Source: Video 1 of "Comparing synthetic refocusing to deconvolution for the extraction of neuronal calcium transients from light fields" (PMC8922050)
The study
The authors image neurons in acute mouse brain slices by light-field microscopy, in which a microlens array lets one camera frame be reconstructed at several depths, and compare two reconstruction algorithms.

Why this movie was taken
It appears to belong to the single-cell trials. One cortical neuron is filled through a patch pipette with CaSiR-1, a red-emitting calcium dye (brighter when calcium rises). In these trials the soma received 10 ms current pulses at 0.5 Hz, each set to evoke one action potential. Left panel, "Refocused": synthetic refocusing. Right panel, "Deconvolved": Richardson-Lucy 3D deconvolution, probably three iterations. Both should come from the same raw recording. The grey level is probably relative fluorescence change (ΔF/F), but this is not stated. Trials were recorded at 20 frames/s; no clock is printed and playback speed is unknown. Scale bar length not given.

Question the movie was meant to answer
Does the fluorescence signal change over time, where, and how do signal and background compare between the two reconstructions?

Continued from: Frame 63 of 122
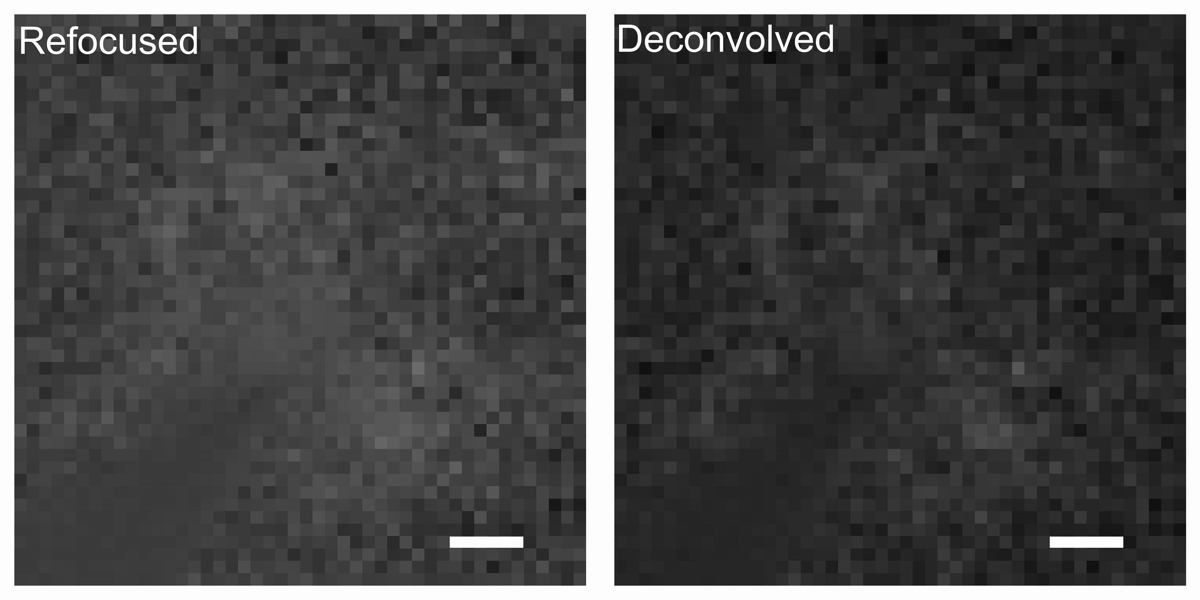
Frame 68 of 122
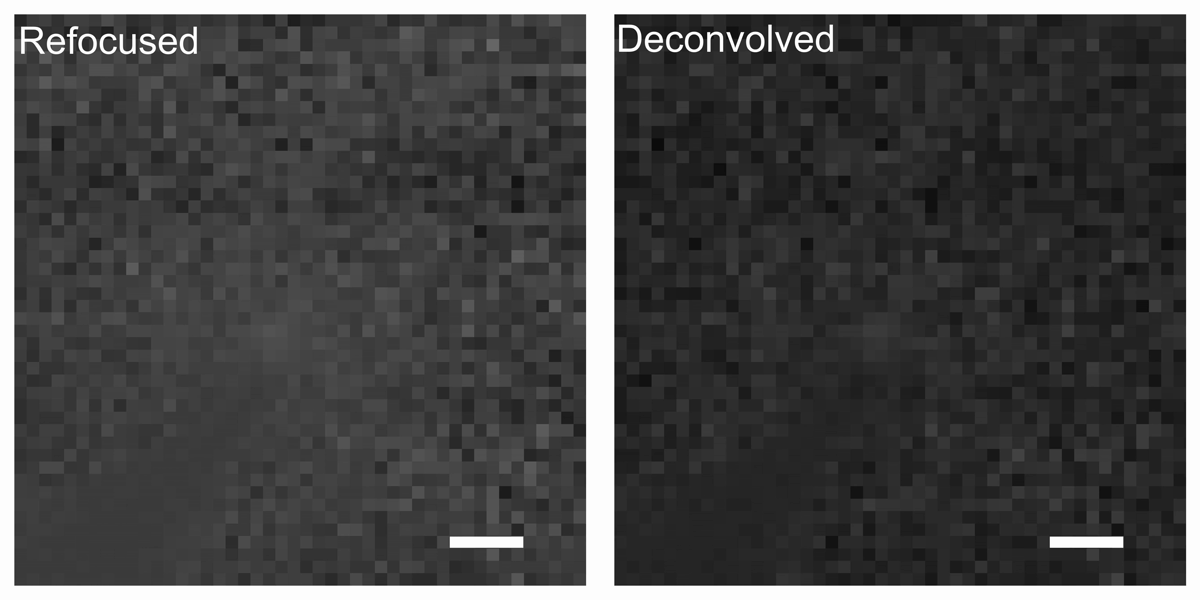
The neuron is completing its third dendritic recovery. In the deconvolved view, the left-hand branch and forked process sink into the flicker within one or two frames. The cluster beyond the pipette tip stays faintly traceable for another frame or two, and by the end no branch stands out. The cluster loses its signal at the same fractional rate, so its longer visibility probably reflects a brighter start rather than slower clearance.

Midway, one long margin of the pipette lightens while the other darkens, in both reconstructions. Paired opposite changes suggest a slight sideways shift of the bright pipette, not calcium entry. The soma at its tip falls smoothly through this, from about two-thirds to half of its peak, so slow clearance continues there; the shift mainly affects the bright patch at the soma's edge.

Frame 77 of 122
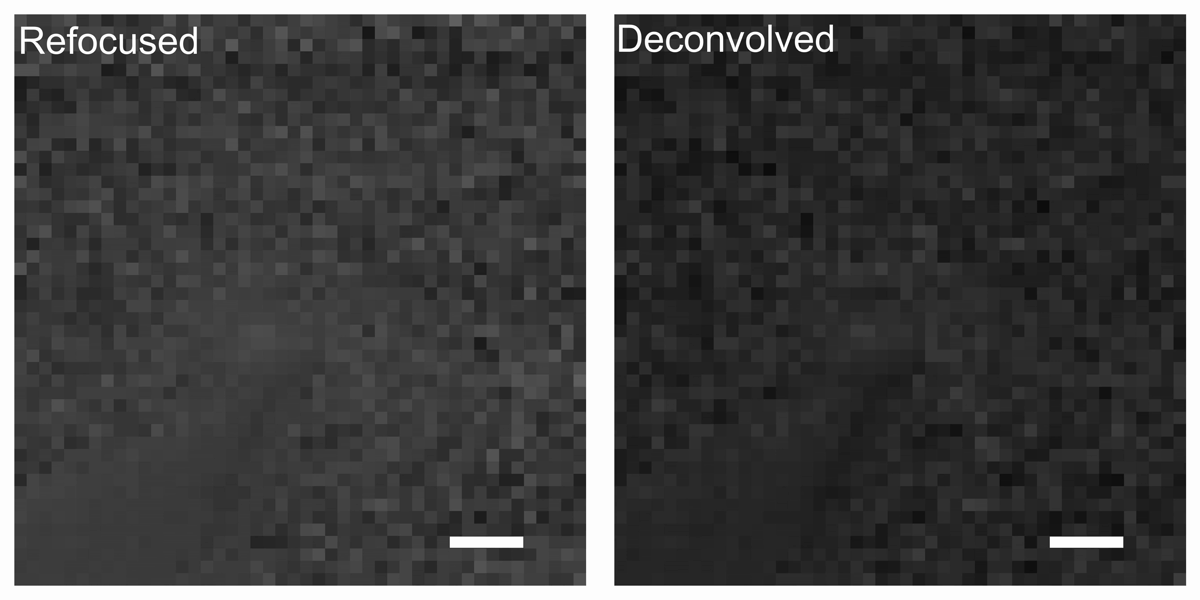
The neuron's dendrites are resting after their third recovery: none rises above the flicker in either reconstruction. If each movie frame is about 100 ms, this adds roughly 0.9 s without detectable dendritic calcium entry, so leak and extrusion are probably near balance again. Three evenly spaced responses favour pulse-driven spikes over spontaneous firing, and the next would be due at about frame 78.

The lower margin of the pipette, up to its tip, turns darker and stays so, while the opposite side is slightly lighter. A real calcium fall confined to one edge is unlikely, so a small, sustained displacement of the bright pipette and soma fits better; the shift seen earlier was its start. Two signals now overlap at the tip: a pale patch on the soma's edge that holds steady, as displacement would give, and the body of the soma, which keeps declining toward rest.

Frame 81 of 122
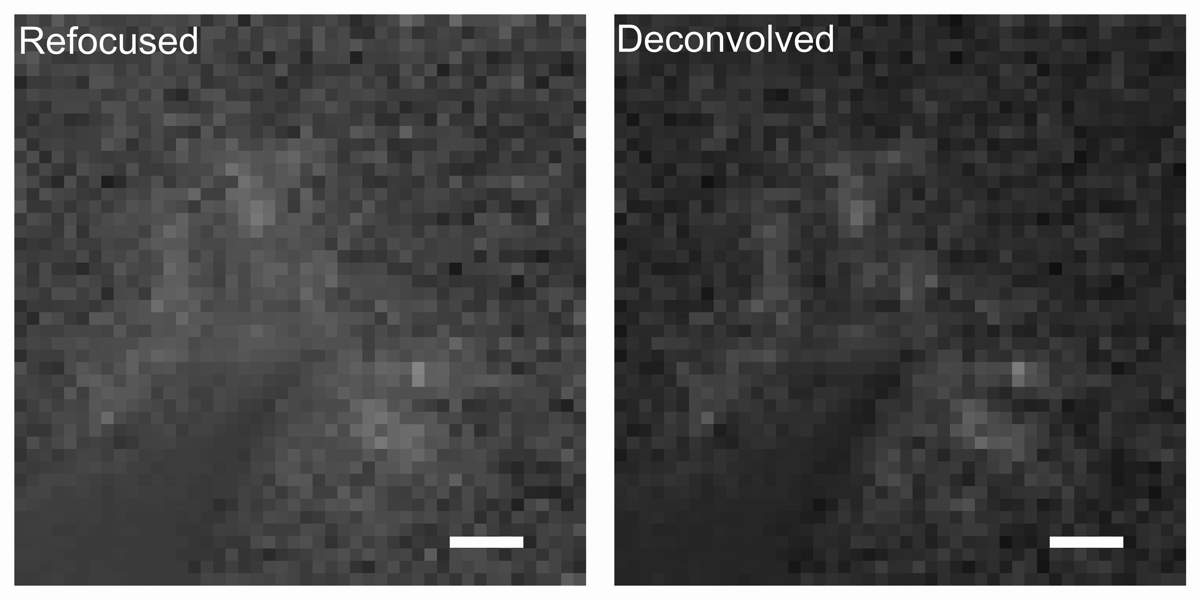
The neuron has probably fired a fourth time, on the predicted frame and again 20 frames after the previous onset, which strengthens the case for pulse-driven spikes. CaSiR-1 signal rises from rest within one frame in the same forked, left-hand and right-hand dendrites, with no travelling front, as expected if a back-propagating spike opens calcium channels almost at once throughout the tree. It falls to about three-quarters in the next frame, below half in the third, and is now weak and patchy. That shallow start to the decline could mean the spike came late in the first frame, or that the dye was near saturation.

A small, bright spot on the upper branch of the right-hand cluster outlasts its neighbours. It may be a swelling or branch point that clears slowly, but one or two noisy pixels could look alike, and agreement between reconstructions of the same recording is not independent evidence.

The soma rises weakly again and clears slowly. The pipette's lower margin was dark before the spike and stays dark, supporting displacement rather than a calcium response.

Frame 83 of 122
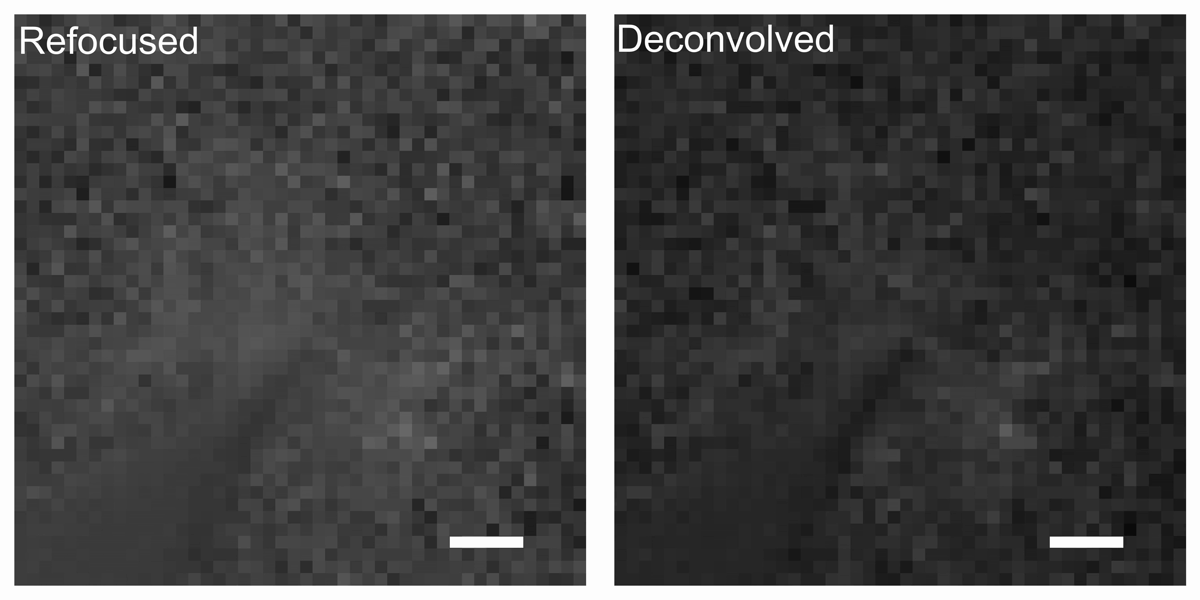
The neuron is clearing its fourth calcium load, and the dendrites again dim in place with no fresh rise, so there is no sign of a second spike. In the deconvolved view the forked process and left-hand branch are faint after one frame and, by the next, barely exceed the flicker. The lower right-hand cluster keeps a weak CaSiR-1 signal longest, but all these dendrites have lost a similar fraction, so its brighter start is enough to explain this. At about 100 ms per frame the fade takes roughly 200 ms, so extrusion and store uptake still show no clear fatigue.

The small bright spot fades over the same two frames, but remains brighter than the cluster average in the first. A slightly slower clearance there is still possible.

In the refocused view, the soma remains as a smooth lightness at the pipette tip, with well over half of its peak left. The dark lower margin beside it probably reflects displacement, which the soma's own decline does not follow.

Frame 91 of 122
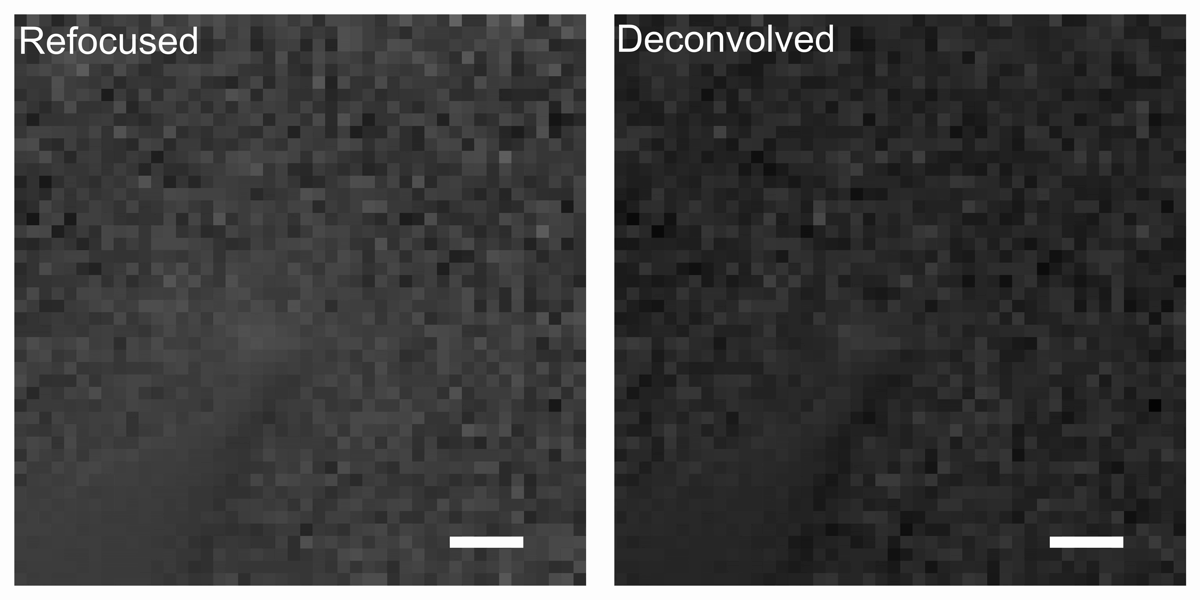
The neuron is completing its fourth dendritic recovery and coming back to rest, with no new calcium entry. In the deconvolved view, the lower right-hand cluster drops to about a tenth of its peak within one frame, while a faint patch along the upper left-hand branch, near 15%, can still be picked out. Two or three frames later, no branch clearly exceeds the flicker. The cluster therefore does not outlast the other dendrites, which argues against slower clearance there. At about 100 ms per frame, the visible response again ends within roughly 0.8 s, so extrusion and store uptake show no obvious slowing.

The soma recovers more gradually, falling to about a quarter of its peak by the end in the refocused view, with a fainter match after deconvolution. A small pale patch on its edge stays brighter, beside a lower margin that remains dark, so displacement persists. Slow somatic clearance and displacement are both probably present, one fading and the other steady.

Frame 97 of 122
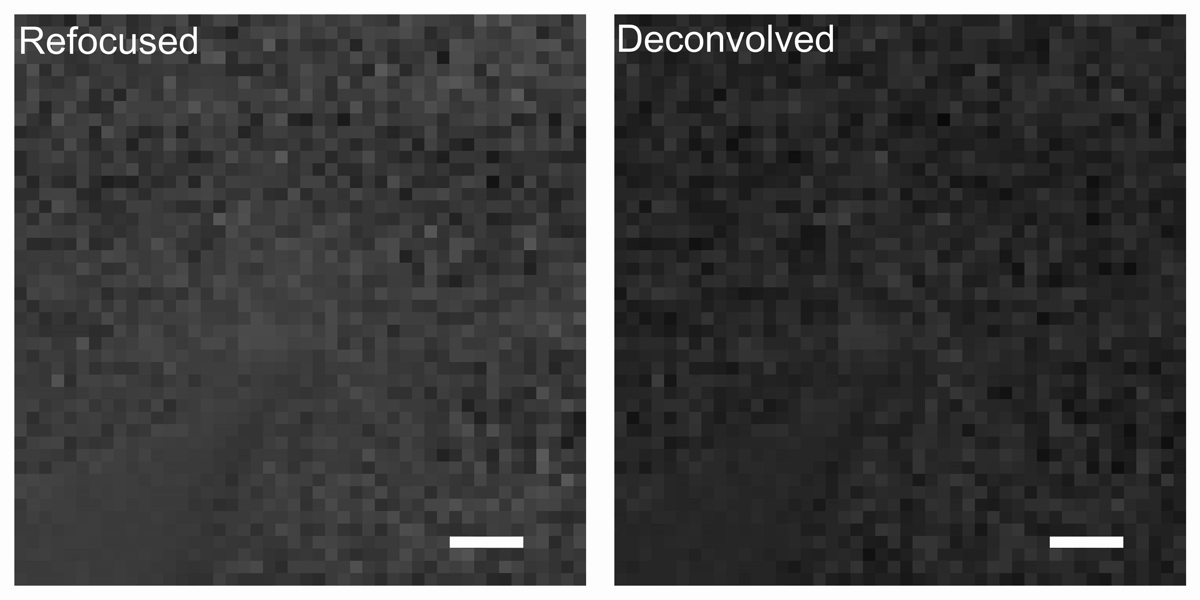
The neuron's dendrites are resting again, with no detectable calcium entry: none of those that responded four times rises above the flicker in either reconstruction. At about 100 ms per movie frame, this adds roughly 0.6 s of quiet. Extrusion and store uptake have probably brought dendritic calcium close to its resting level, and the neuron waits for the next pulse, due at about frame 98 if the 20-frame spacing holds. Diffuse lightening away from the soma in the refocused view comes and goes within single frames without tracing a branch, so it gives no evidence of firing.

The soma settles at about a fifth of its peak in the refocused view, so it will again meet the next spike before full recovery. The pipette's lower margin stays dark throughout, with only small frame-to-frame changes, and the pale patch on the soma's edge persists. That looks like a held displacement of the pipette and soma rather than continuing drift.

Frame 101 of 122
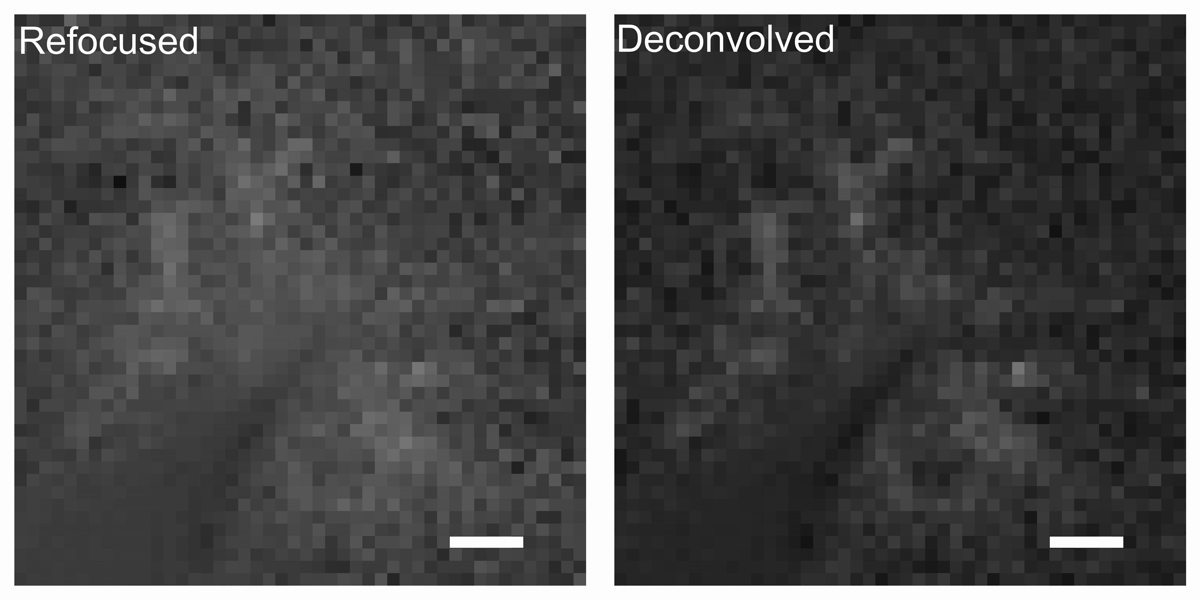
The neuron has probably fired a fifth time, exactly on the predicted frame. CaSiR-1 signal rises from rest in a single frame across the same dendrites, with no travelling front. Five evenly spaced responses of nearly equal size favour one pulse-driven, back-propagating spike per pulse, with little calcium carried over in the dendrites.

Clearance again starts gently, to about three-quarters in the second frame, then drops below half in the third and leaves weak traces. The early fall differs between branches without following their brightness, so it gives the dye saturation I suggested little support; a spike late in the first frame remains possible. The upper part of the left-hand branch keeps slightly more of its signal than the fork by the third and fourth frames, so its calcium may clear a little more slowly.

The small spot on the upper branch of the right-hand cluster again outlasts its neighbours, as a slow-clearing swelling or branch point would. The soma starts about a fifth of its peak above rest, rises weakly and peaks a frame late. The pipette does not brighten, and its lower margin stays dark, as expected for displacement.

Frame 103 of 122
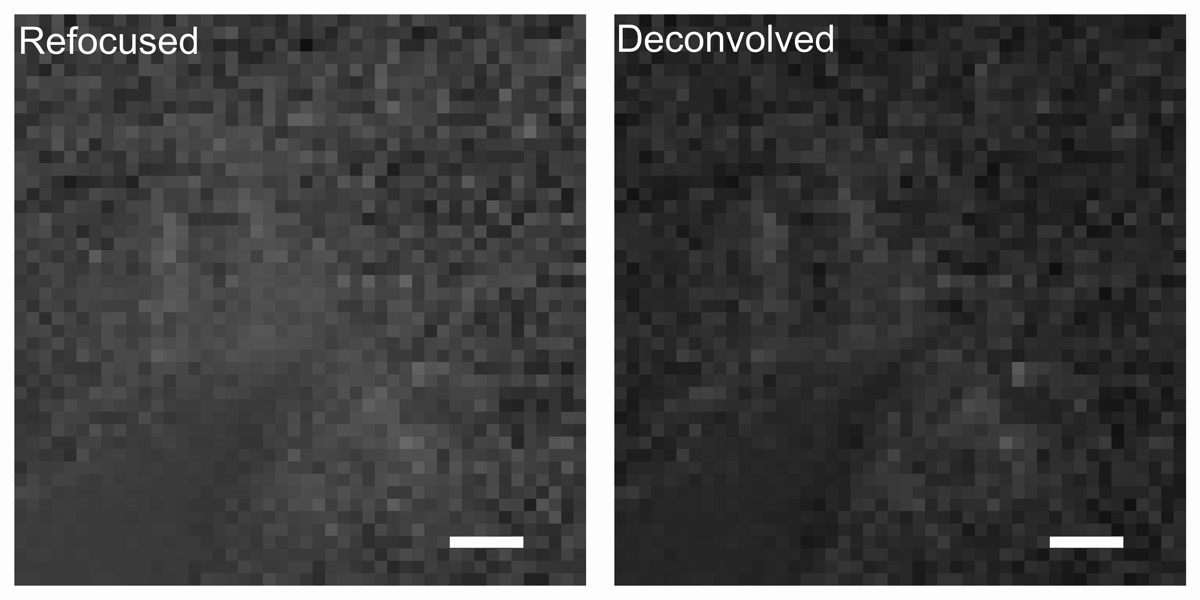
The neuron is clearing its fifth calcium load. Its dendrites dim in place with no fresh rise, so there is no sign of a second spike. In the deconvolved view, the fork loses its side arm within one frame, leaving a thin trace. The upper left-hand branch fades slightly more gently and by the end is about as visible as the lower right-hand cluster, which started brighter. The cluster therefore does not clear slowest; calibre, dye content or noise could make the order vary. At about 100 ms per frame, this slower tail covers roughly 200 ms, so extrusion and store uptake still show no clear fatigue.

The small spot on the upper branch of the cluster keeps about a quarter of its peak through both frames, against a fifth to a seventh in the cluster. A slow-clearing swelling remains possible, though noise in so small a spot is large.

The soma persists as a smooth lightness at the pipette tip with more than half of its peak, well behind the dendrites, as slow clearance from a large cell body predicts.

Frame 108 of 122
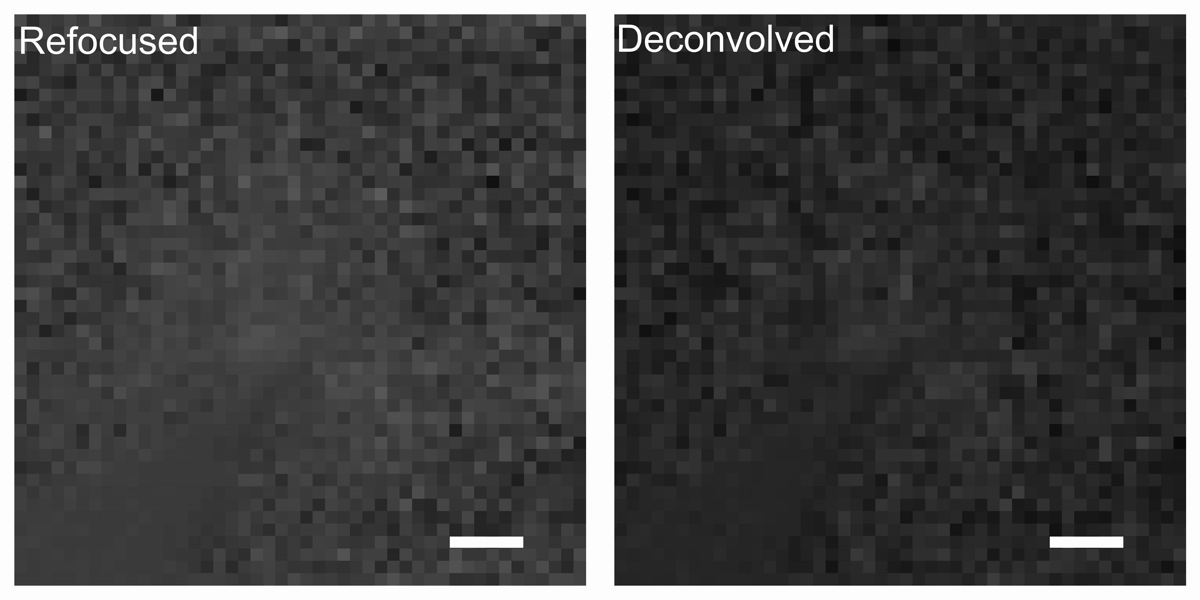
The neuron is completing its fifth dendritic recovery, with no new calcium entry. In the deconvolved view, the lower right-hand cluster and left-hand branch sink close to the flicker over the first one or two frames. A thin trace of the fork is still visible at frame 105, and by the end no branch stands out. Differences between the main branches are now too small to rank their clearance. At about 100 ms per frame, the visible response again ends within roughly 0.8 s, with no obvious slowing of extrusion or store uptake.

The small spot on the upper branch of the cluster fades over several frames rather than vanishing at once, so a slightly slow-clearing site is still possible.

The soma at the pipette tip remains clearly above rest in the refocused view, faintly matched after deconvolution, and keeps falling slowly, to about two-fifths of its peak. The steady dark lower margin and the pale edge of the soma point to displacement as well, but a fixed shift alone would not decline after each spike.

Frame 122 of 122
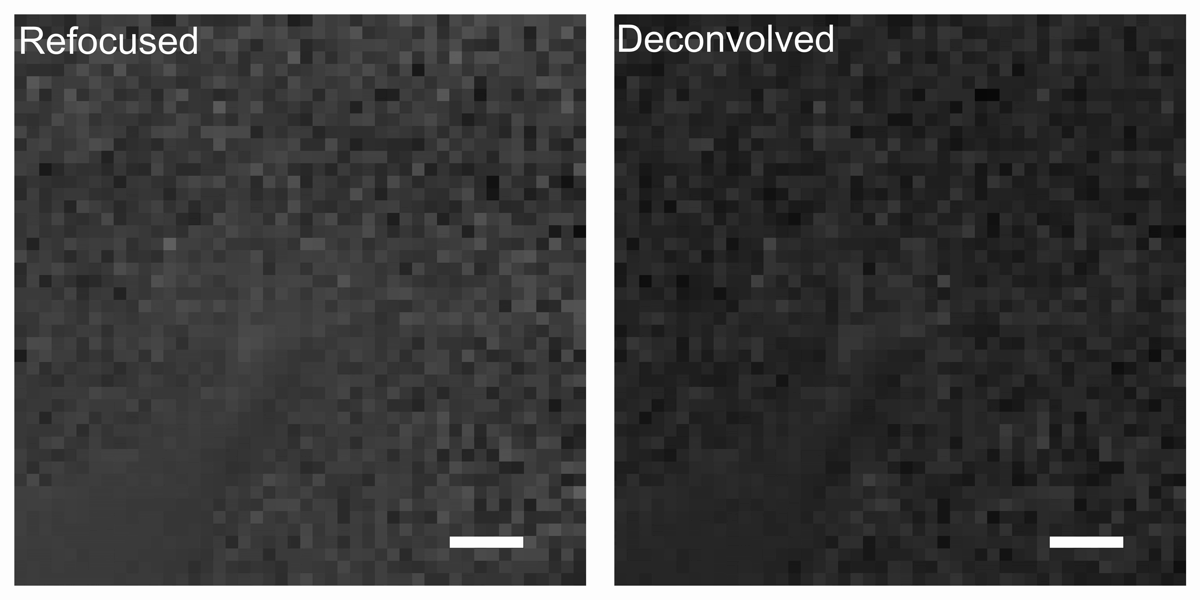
The neuron stays at rest to the end, with no detectable calcium entry: none of the dendrites that responded five times stands out from the flicker in either reconstruction. A sixth response was due at about frame 118, and earlier ones were strong for two frames after onset, yet dendritic signal stays at baseline through frame 122. The simplest explanation is that the pulse train stopped after five. This favours driven spikes over an intrinsic rhythm, although a pulse that failed to evoke a spike would look the same.

Without a new spike, the soma completes its slow recovery and reaches its starting level by the last two frames, about 2.4 s after the last onset if each frame is 100 ms. That supports slow calcium clearance from the cell body. The pale patch on the soma's edge does not return to its starting level, and it lies opposite a dark band along the pipette's lower margin in both views. This lasting remainder is better explained by displacement of the pipette and soma.

